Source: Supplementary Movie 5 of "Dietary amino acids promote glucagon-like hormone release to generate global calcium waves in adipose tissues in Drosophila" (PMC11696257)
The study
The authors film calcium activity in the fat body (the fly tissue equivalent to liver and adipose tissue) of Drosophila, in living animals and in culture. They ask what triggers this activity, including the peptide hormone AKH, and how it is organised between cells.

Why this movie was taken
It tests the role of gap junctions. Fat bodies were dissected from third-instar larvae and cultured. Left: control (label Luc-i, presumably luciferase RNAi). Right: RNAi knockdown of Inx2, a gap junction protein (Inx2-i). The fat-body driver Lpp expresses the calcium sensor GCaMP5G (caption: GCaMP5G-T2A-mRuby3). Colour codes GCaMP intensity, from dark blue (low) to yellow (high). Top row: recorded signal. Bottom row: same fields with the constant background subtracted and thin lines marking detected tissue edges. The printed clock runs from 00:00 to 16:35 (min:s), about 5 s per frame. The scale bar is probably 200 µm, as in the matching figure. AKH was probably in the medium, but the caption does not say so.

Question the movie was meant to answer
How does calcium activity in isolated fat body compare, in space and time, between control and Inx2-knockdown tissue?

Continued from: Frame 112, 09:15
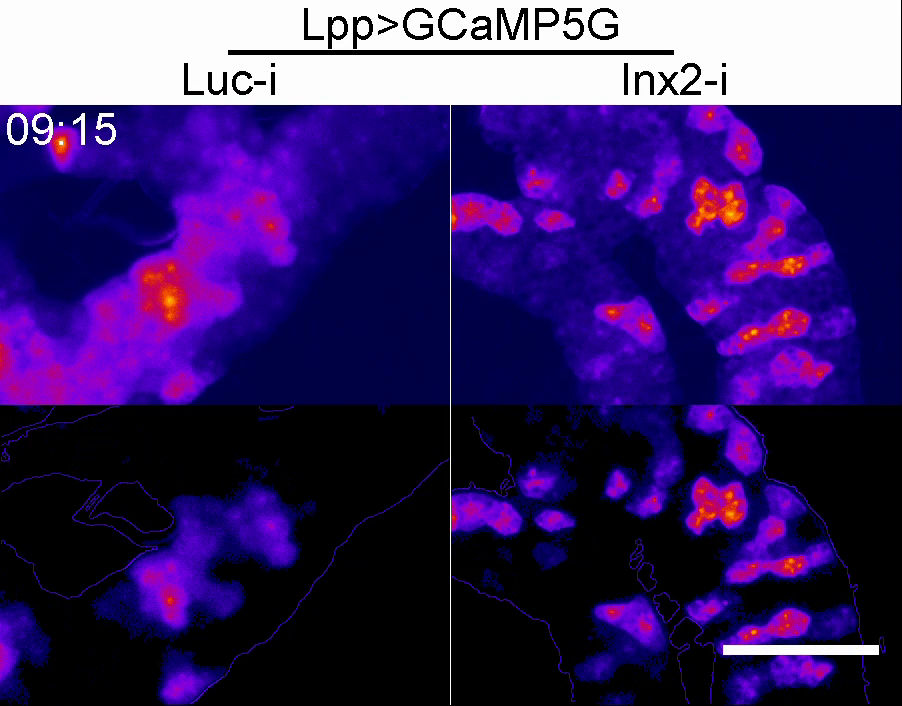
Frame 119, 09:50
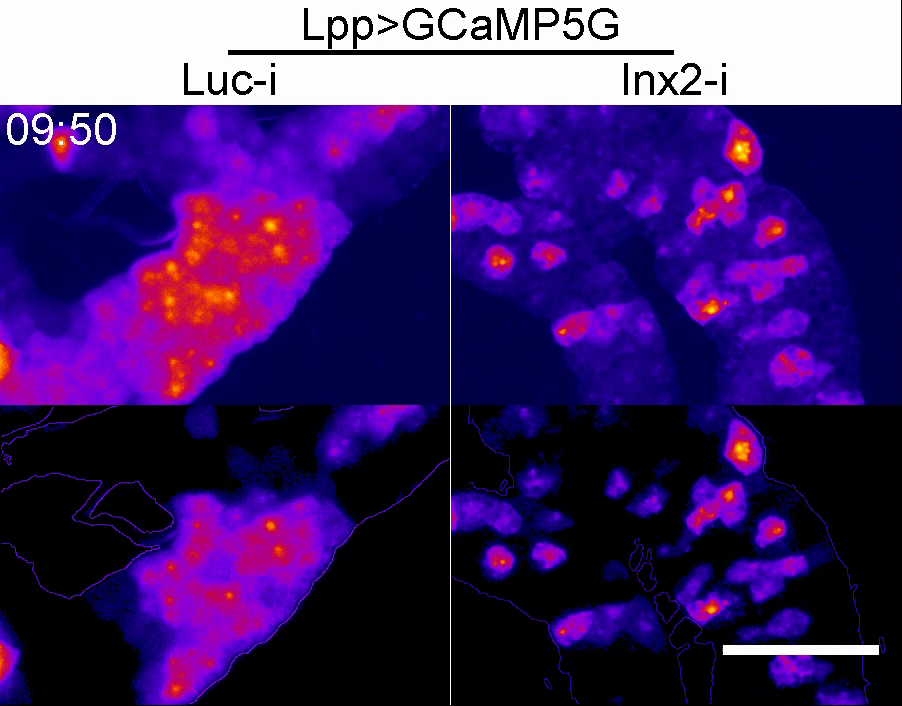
Control cells around the bend now reactivate together. The bend group, the cells climbing from the lobe and the tissue-edge spot spread into one another, advancing at roughly 2 µm/s, until activity spans the sheet from gap to outer edge. Calcium also climbs inside the group while its borders expand, as expected if coupled cells pool messenger. A small enclosed pocket rises last, between 09:40 and 09:50, so even cells with active neighbours can lag, probably because they are less recovered or more weakly coupled. Meanwhile activity appears in the far arm at the field border from about 09:20 and extends inward to nearly meet this block, so it probably entered from tissue outside view.

Inx2-knockdown cells show no comparable merger. Right-lobe chains dim or break up, leaving strong single cells, while one beside the cleft and another at the outer edge rise. In the other lobe, two cells fire beside a fading band, and cleft-side activity passes to an outer cell: local handover without broad recruitment.

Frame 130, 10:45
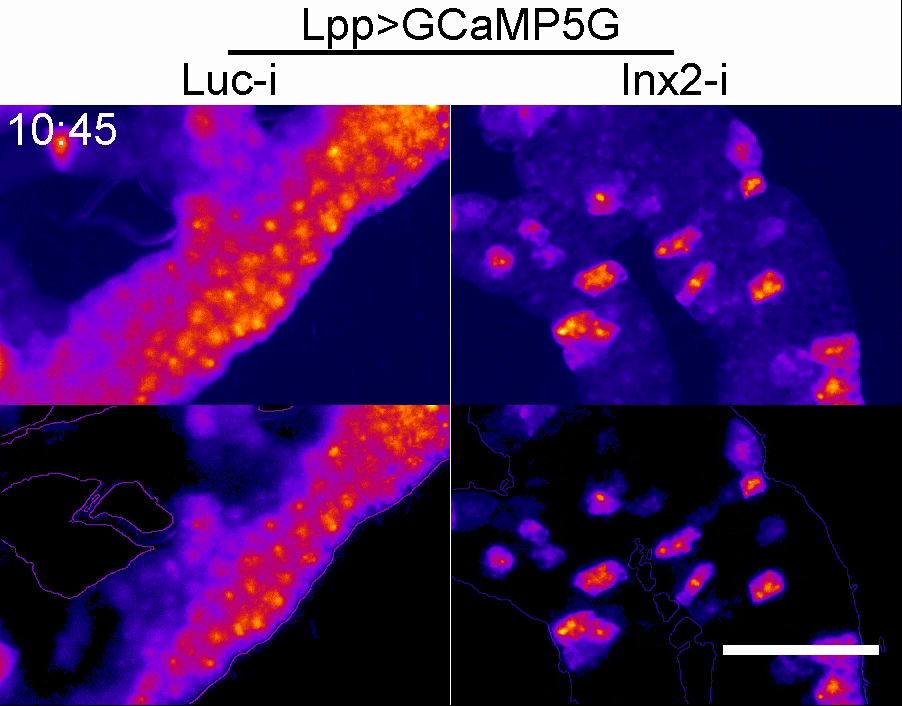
Control cells now repeat the merger seen near 05:05. Far-arm activity strengthens and spreads inward as the bend group spreads outward. The two touch by about 10:10 to 10:20, and the pocket between them at the tissue edge fills by 10:35, leaving one continuous band. This stretch had fallen quiet around 06:10, so its cells have regained excitability, and the merger re-forms more slowly than before, probably because some were less recovered. Gap-side cells meanwhile lose calcium, having fired earlier, so activity shifts toward the outer edge.

Inx2-knockdown cells also join up, but briefly. By about 10:20 a narrow chain crosses the right lobe from outer edge to cleft, then its middle recovers and leaves bright cells at both ends. The outer-edge cell rises as its neighbour fades, while other cells fire beside the cleft in the opposite lobe and lower along the outer edge. By 10:45 mostly separate cells remain, several very bright, and many are the same cells that stood out at 03:15. Single cells thus keep their own cycle of about seven and a half minutes, so weak coupling seems to impair sustained collective activity more than each cell's own response.

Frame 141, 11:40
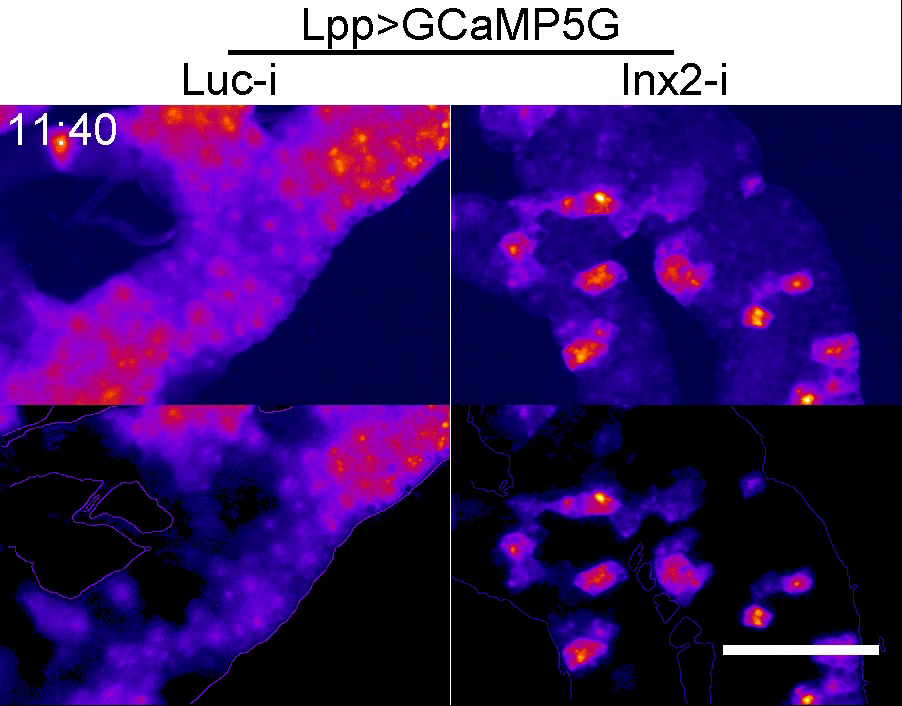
Control cells now leave the shared active state together. Calcium along the tissue edge, from bend to lower lobe, falls slowly at first, then steeply after about 11:10, until only weak signal above background remains by 11:40. The far arm stays higher longest. This near-simultaneous recovery suggests that coupling, or a shared firing history, aligns release shutdown as well as onset. Where the strand above the gap meets the field border, a weak group that had begun rising by about 09:40 keeps growing and spreads toward the bend at about 1 µm/s. Its cells had fallen quiet by about 08:00, so this fits renewed excitability after roughly two minutes.

Inx2-knockdown cells keep changing places locally. Beside the cleft, cells between two responders fire as those fade, forming one cluster; farther out, two neighbours replace a declining cell. In the other lobe, a chain extends both ways from a bright cell, and tissue above the cleft head rises weakly. One cell stays high throughout, so at 10:45 I overstated sustained activity as a control-specific feature.

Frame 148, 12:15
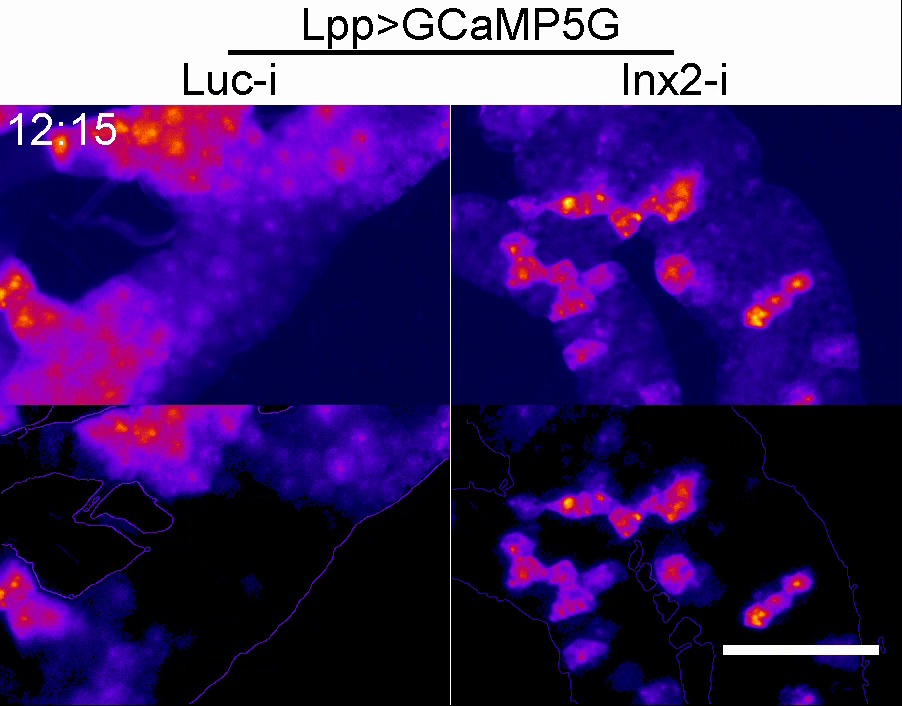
Control cells along the tissue edge finish recovering, and the far arm, which stayed high longest, now falls steeply within about 35 s. Firing restarts on both sides of this quiet region. The strand cluster brightens and extends along the gap, away from the bend, by about 60 µm in 35 s, while its bend-facing border sharpens and enters none of the freshly recovered tissue. Those cells are probably refractory, which would steer the wave into tissue that has rested longer. In the opposite lobe, cells beside the gap climb from about 12:00, most strongly at the field border, so this activity may have entered from outside.

Inx2-knockdown cells build longer chains by filling gaps. The weak tissue above the cleft head becomes strongly active and joins the other lobe's chain, spanning roughly 240 µm but only one or two cells wide. By 12:00 an intervening cell links the right-lobe pair, and new cells bridge two responders in the other lobe as one of these fades. Much of this pattern, around the cleft head and in the left lobe, repeats that of about 05:05, seven minutes earlier. Cells that each cycle with a stable rhythm would rebuild the same chain, so it need not mean that a signal travelled along it; fixed routes of residual coupling remain possible.

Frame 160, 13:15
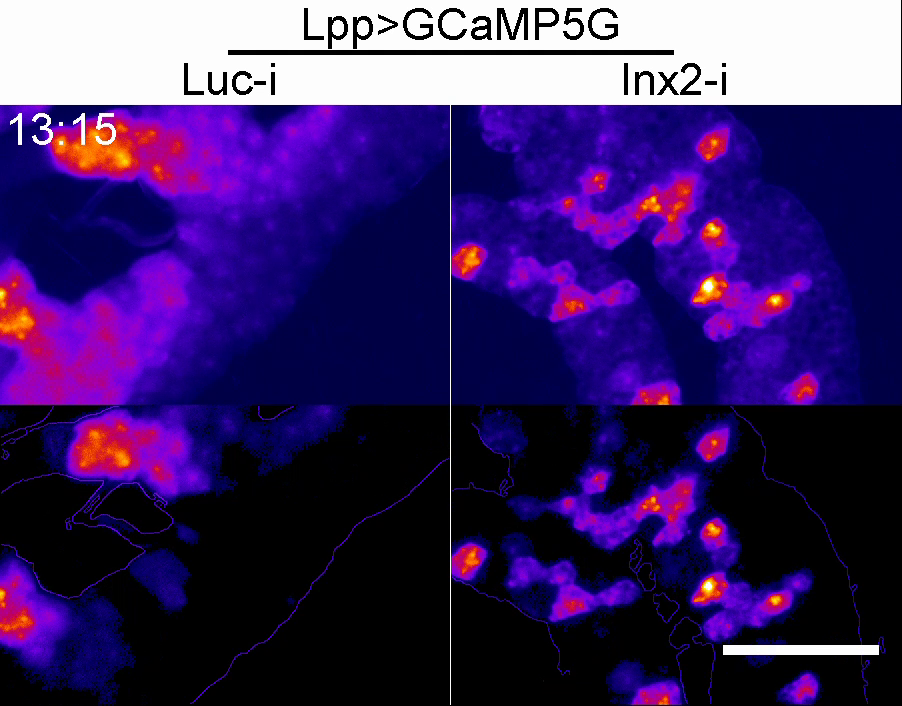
Control cells now contract their activity into fewer, hotter groups. In the strand above the gap, calcium climbs in cells farther from the bend while their bend-facing neighbours recover; the cluster intensifies but its leading edge hardly advances. Cells in the opposite lobe also strengthen at the field border as those inward fade, and the far arm finishes recovering. A weak group appears beside the gap near the bend by about 13:05. These gap-side cells had faded only by about 11:30, so a rest of one and a half to two minutes again restores excitability, although no strong front links them to either cluster.

Inx2-knockdown cells keep starting and changing places at many sites. Beside the cleft, one cell fades as its neighbour rises from about 12:25 to become the brightest in the field; cells between it and the outer chain then fire by 13:15. Three other cells start across quiet tissue. Above the cleft head, a link recovers by 12:45, then adjoining cells reconnect the chain below it. That could be relay through another coupled neighbour, or simply adjoining cells reaching their own firing time.

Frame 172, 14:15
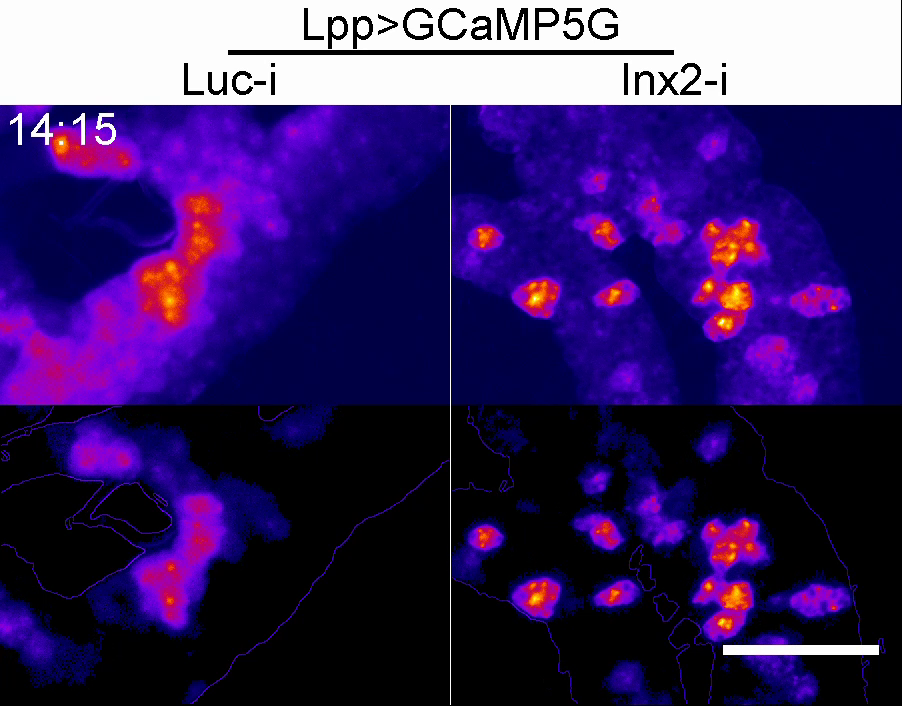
Control cells around the bend now fire again as a connected group. The weak gap-side group brightens first, then cells between it and the strand cluster rise, and by about 13:45 an active arc rounds the gap. Over the next 30 s its bend segment, about 170 µm long, intensifies largely in place, its lower part leading, while the strand cluster and the opposite-lobe group recover. The gap-side group rose before the bridge formed, so it may have started on its own, with the strand helping to fill the bridge. Weak activity spreads outward from the bend only from about 14:05, over two minutes after the tissue edge recovered, as expected if refractory cells had confined the arc to the gap side.

Inx2-knockdown cells lose their long chains: links above the cleft head and in the left lobe recover while separate cells stay bright. In the right lobe, cells beside earlier responders build two compact clusters, and activity passes to the outer edge as the cells that carried it fade. Local recruitment thus persists, but connections between active cells are short-lived.

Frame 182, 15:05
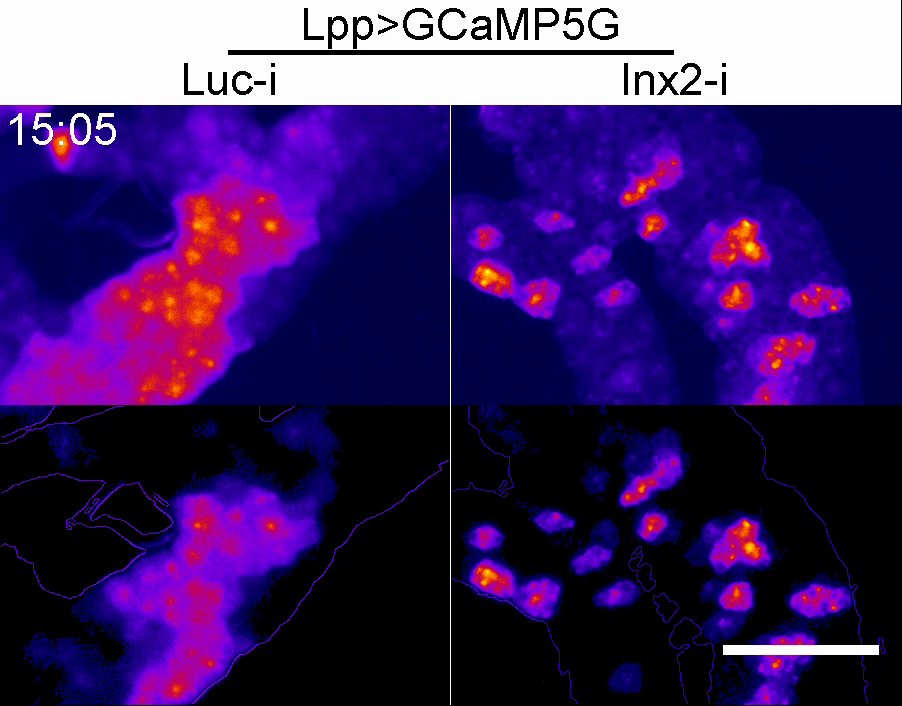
Control cells again recruit across the sheet. Around the bend, cells first gain calcium in place, then their front pushes toward the far arm at roughly 1 µm/s. Separately, a faint group at the lower tissue edge grows from about 14:25, most likely started by itself or fed from outside the field, and joins the bend group by 14:50. This closely repeats the edge spot and merger of 09:00 to 09:50, so these cells seem to re-enter the active state about every five minutes, probably set by how long release and stores take to recover. Cells at the outer edge between the two advancing parts still lag. The strand cluster meanwhile recovers, apart from its cells at the field border.

Inx2-knockdown cells show only local exchange. Near the left lobe's outer edge, a cell rises as its neighbour fades; beside the cleft, one declines while two nearby rise. Cells above the cleft head brighten into a short chain, but the right-lobe clusters shrink. Many cells are active without merging, which supports Inx2 coupling as what broadens recruitment.

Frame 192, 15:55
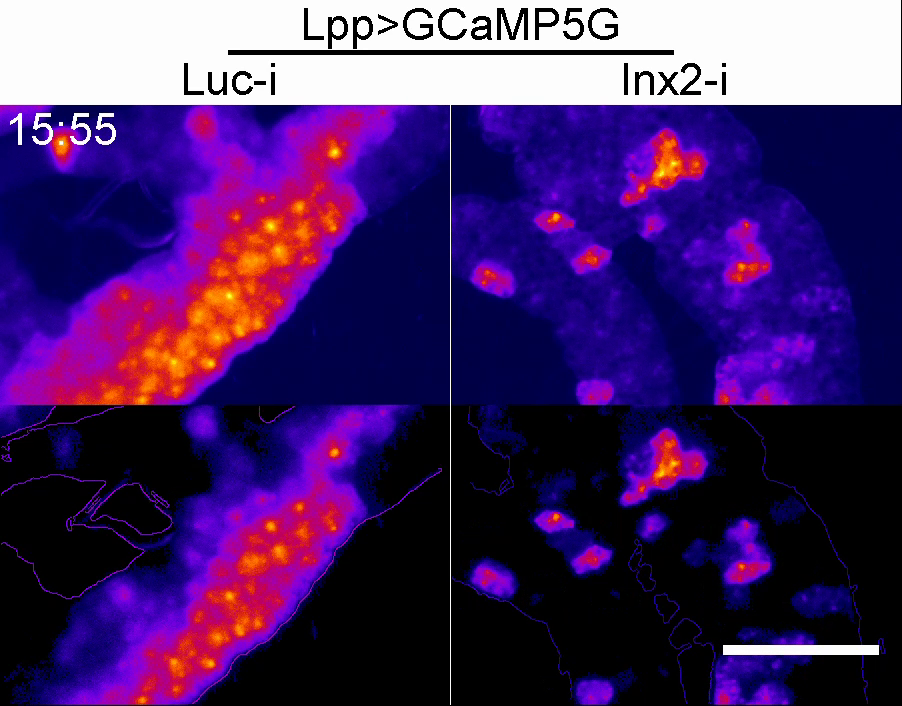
Control cells around the bend now merge with their neighbours for a third time. Cells that lagged at the outer edge fill in by about 15:40, as activity closes on them from the bend and the lower group, while the far-arm front keeps moving at roughly 1 µm/s. Beyond it, far-arm cells rise from about 15:15 to 15:30 and join by 15:40, so they started separately or were fed from outside the field. Earlier mergers came near 05:00 and 10:20, so the roughly five-minute recurrence holds for the group as well as for single sites. Gap-side cells recover as the edge peaks, again passing activity outward.

Inx2-knockdown cells still exchange activity locally. The chain above the cleft head thickens into a bright cluster as flanking cells fire, while the cleft-head cell fades. In the left lobe, two inner cells brighten as outer ones recover, and a cell lower down starts across quiet tissue by 15:40. The right-lobe outer-edge cells recover, and lower neighbours form a weak block, without sheet-wide recruitment.

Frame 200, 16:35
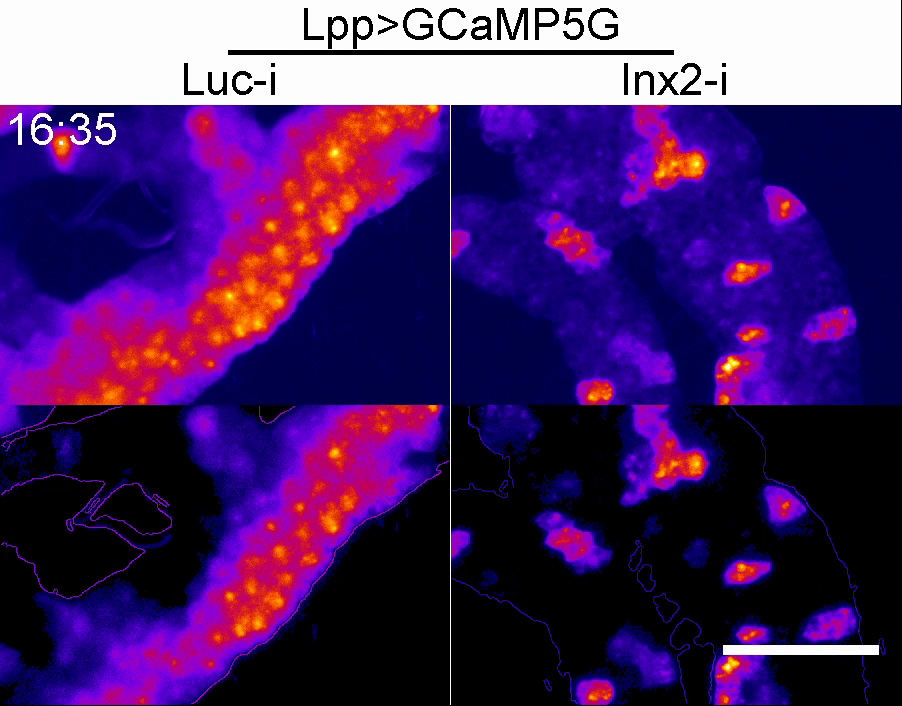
Control cells now complete the third merger: activity fills the far arm to the field border while the earlier responders recover. Along the outer edge the front covers roughly 100 µm in 40 s, over 2 µm/s, and cells near the gap rise too, leaving one lagging notch at the edge. Calcium falls meanwhile in the lower and gap-side cells that fired first, so the group again passes activity onward.

Inx2-knockdown cells again fire in small units. In the left lobe, a cell between two responders fires by about 16:15 and outlasts both. Activity from the upper cluster reaches the field border as its lower tail fades. Two outer-edge cells in the right lobe start separately from about 16:10, each for a third time after 00:00 and 07:20, while the weak block shrinks to a few strong cells.

Over the whole movie, knockdown cells keep firing strongly and refire about every eight minutes, against about five and a half in control. What they lose is shared timing: neighbouring control cells rise and fall almost together, whereas most knockdown neighbours do not. Inx2 junctions therefore probably coordinate neighbours by sharing IP3 or calcium, and perhaps also shorten the cycle.

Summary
Fat body cells raise cytosolic calcium in transients of about one and a half to two minutes, probably by IP3-driven ER release downstream of hormone receptors. The same study's companion movie supports this: with AKH added, control tissue shows repeated waves, while tissue lacking the AKH receptor or Gαq is almost wave-free. In this movie's control tissue, activity starts as multicellular patches (00:00), which shift at about 1 to 2 µm/s and ebb to a low near 03:00. One remaining cluster widens and merges with others into a band by 05:05. Cells then recover, leaving small remnants by 08:25. Activity regrows (09:15), merges again by 10:35, fades along the tissue edge by 11:40, and a third merger forms from about 15:40. Recovered cells usually stay silent for about two minutes or longer, as expected if they are refractory.

With Inx2 knocked down, cells fire strongly throughout, first mostly singly (00:00), then also in chains and clusters. Most are one or two cells wide (12:15), but one block where the lobes join lights up almost at once (06:30). Many cells refire about eight minutes later in a similar order. No sheet-wide front forms.

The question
Control cells act together: the share of responsive tissue that is active swings from about 2% (08:50) to about 64% (05:40), and neighbouring cells follow nearly the same time course (mean correlation about 0.75). In the knockdown it varies only between about 8% and 37%, and neighbours are barely correlated (about 0.19). Single transients last nearly as long (about 90 s against 105 s), so the loss is mainly of coordination. Cycles are also longer, about 8 min against 5.4 min.

Some knockdown neighbours fire as an earlier one fades, about 90 to 120 s apart and somewhat more often than chance predicts. Outside the joining block, starts within 20 s of each other are no commoner than chance, so most chains need not be relays. In fly wing discs, Inx2 knockdown likewise replaces broad waves with flashes of single cells or small groups (PMC4980486).

The movie answers the descriptive question clearly for these two samples. It answers the mechanism only partly: it shows one tissue each, without knockdown efficiency, and cannot identify the shared messenger or the role of AKH.

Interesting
1. Control mergers recur about every five and a half minutes (near 05:05, 10:35 and 15:40). Store refilling or receptor recovery may set the interval. The recurrence is clear, but three cycles make the period only moderately secure. Longer recordings with altered SERCA activity or AKH dose would test it.

2. Knockdown tissue replays itself: much of the pattern at 03:15 returns by about 10:45 and that at 05:05 by about 12:15, and two outer-edge cells fire at 00:00, 07:30 and 16:25. Each cell may be its own slow oscillator that keeps its phase, or residual junctions may fix the routes. The replay is firm for two cycles, its cause is not. Blocking gap junctions fully, or resetting one cell by uncaging IP3, would tell these apart: independent neighbours would keep their timing.

3. Knockdown cells are slower than control cells, with cycles about half as long again. Coupling may let the quickest cells pace the rest, or the samples may differ in hormone exposure. Varying AKH dose in many matched tissues would test it.

